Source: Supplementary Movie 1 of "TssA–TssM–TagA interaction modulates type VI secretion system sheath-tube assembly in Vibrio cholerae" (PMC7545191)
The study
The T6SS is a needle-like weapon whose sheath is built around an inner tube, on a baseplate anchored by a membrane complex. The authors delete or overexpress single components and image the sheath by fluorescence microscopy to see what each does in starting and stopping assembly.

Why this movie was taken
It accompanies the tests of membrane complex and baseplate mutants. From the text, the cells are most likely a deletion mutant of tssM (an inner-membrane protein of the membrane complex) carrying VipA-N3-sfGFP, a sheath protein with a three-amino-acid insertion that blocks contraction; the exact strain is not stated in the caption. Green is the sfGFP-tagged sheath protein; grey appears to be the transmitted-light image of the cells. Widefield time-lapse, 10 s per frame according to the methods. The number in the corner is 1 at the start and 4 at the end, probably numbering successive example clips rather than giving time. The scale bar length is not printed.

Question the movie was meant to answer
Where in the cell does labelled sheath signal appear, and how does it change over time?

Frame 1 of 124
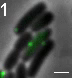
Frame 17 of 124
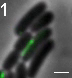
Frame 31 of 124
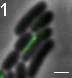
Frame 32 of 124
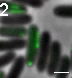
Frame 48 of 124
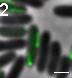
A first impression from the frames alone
There may be two kinds of start: long-lived bright foci that remain as the base, and new faint foci whose rods slip off the pole. Seen: in groups 1, 2 and the first rod of group 4, a bright focus waits from nearly a minute to over two minutes, and the rod keeps a bright spot at that end. At the poles (groups 2 and 4) this base stays put. In group 3 and the late rod of group 4, a faint focus appears and becomes a rod within about one to three frames, no bright spot remains at the start pole, and the young rod leaves it. Inference: the lingering focus is not a required intermediate. Bright foci could be clusters holding several baseplates or short sheaths, while faint ones could be single free baseplates. This qualifies the notes' general statement that initiation passes through a slow waiting focus. There are only five events.

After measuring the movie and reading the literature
Sheath rods start on old spots or anew
In bacteria lacking an anchoring protein, three of five weapon rods grew from a spot already present for over a minute and two from a spot that had just appeared, but these five examples do not show two separate kinds of start.

Not tested: whether rods prefer old foci, what a focus contains, and whether starts fall into two groups. No other movie of this strain exists, baseplates are unlabelled, and there are five chosen events.

The movie shows V. cholerae lacking TssM, the inner-membrane anchor of the type VI machine, with a sheath that cannot contract. In 3 of 5 starts (G1, G2, G4a) a bright focus is already there when the clip opens and the rod grows from it after at least 110, 120 and 70 s. In 2 of 5 (G3, G4b) nothing stands out until one to three frames before a rod appears. A visible lingering focus therefore does not precede every start, though a weak one could be hidden by the display floor in clip 3 or by bright cytoplasm in G4b.

The proposed two kinds are not supported. Faintness of G3 is mostly that of its cell: scaled to its own rod its focus is 0.75, against 0.78 for G2's waiting focus. The bright G1 base shifts by 0.3-0.5 um and fades, and the G3 rear returns towards the pole. For the split: G2 and G4a keep a spot and stay, while both new-focus rods leave the pole without one.

A simpler account is ordinary growth, sometimes at old sheath material. In G1 and G2 the focus is steady (largest two-frame rise 9 and 11), then jumps by 47 and 51 just before elongation; a bright focus that makes no rod never rises by more than 20 in two frames before the last frame, though it drifts between 80 and 139. G3 gains a similar 0.75 rod. But G4a shows no rise, perhaps because it is near the display ceiling, and G4b only 0.30, so the step is seen in 3 of 5. Some brightening is expected at any start below optical resolution, so this does not by itself exclude two routes. In contractile tssM-deletion cells 35 of 39 foci persist and none extends at a strict threshold; 7 of 67 may at a loose one.

The authors plot 30 start sites with foci of varied brightness, told reviewers that polar foci are likely sheath aggregates, and propose weak anchoring. A rod with a bright end is visible in their Fig. 3c. Sheath detachment without TagA (PMC6745524) and unstable TssK foci without TssM (PMC6657622) make loose bases expected. What is left is a description of five starts. Two classes are neither shown nor excluded.

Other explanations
1) Reader's model, two kinds of start with many or single baseplates. About 15%. For: in 5 of 5 starts a new focus goes with no kept spot and an old focus with at least a transient one; 2 of 2 new-focus rods leave the pole and 2 of 2 polar old-focus bases stay. Against: G1's bright base moves and fades; G3's rear returns; scaled brightness overlaps (G2 0.78 waiting, G3 0.75); waits are cut off; no baseplate seen; n=5, chosen as examples.
2) Same focus type caught at different waits, expression and display levels. About 20%. For: clip 3 cytoplasm reads about 0 (low expression or crushed display floor), and bright cytoplasm could hide a weak focus in G4b. Against: a focus as strong as G2's (0.78 rod) would have shown in G3 at 63-64 and probably in G4b.
3) Stalled short or end-on sheath that resumes growth. About 15%. For: excess near one rod in G1 and G2; VipA-N3 sheaths are stable (PMC5797969). Against: does not by itself explain the G2 and G4a base spot staying brighter than the rod.
Remaining 5% other. Splicing excluded; field-wide normalisation excluded for the G2 step.

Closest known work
Nearest: PMC7545191 (source, opened): start foci of varied brightness, scattered start sites, weak anchoring and starts without the membrane complex proposed. Left as new: only the frame-by-frame description that 3 of 5 starts used a focus already present and 2 of 5 did not, with base behaviour.
PMC6657622 (opened, passages): P. aeruginosa TssK foci form without TssM but lose lateral stabilisation; TssK and TssB maxima 20 +/- 10 s apart. Differs: species, baseplate label, contractile sheath.
PMC6745524 (opened, passages): in V. cholerae tagA deletion growing sheaths may detach from the anchor and extend; overproduced TagA gives static sheath foci with TssA. Differs: contractile, TssM present.
PMC5797969 (opened, passages): VipA-N3 sheaths static and stable up to an hour. Differs: membrane complex intact.
PMC5511345 (opened, passages): subunits add at the end away from the start site.
PMC5813253, PMC4604203: seen in search only.

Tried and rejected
Threshold rod-end tracking failed in bright cytoplasm (early G1, G2); kymographs and peak position used instead. Steepest-edge tracking locked on the bright spot in G2 and G4a, so no front speeds. Movie 2 spot count at low threshold (550 spots, including cell texture) dropped. Absolute brightness across clips not compared: expression and display scaling differ, and images were normalised for bleaching. Field-wide normalisation as cause of the G2 step rejected. My earlier claim that the last step is alike in all starts is withdrawn: 3 of 5 show it.

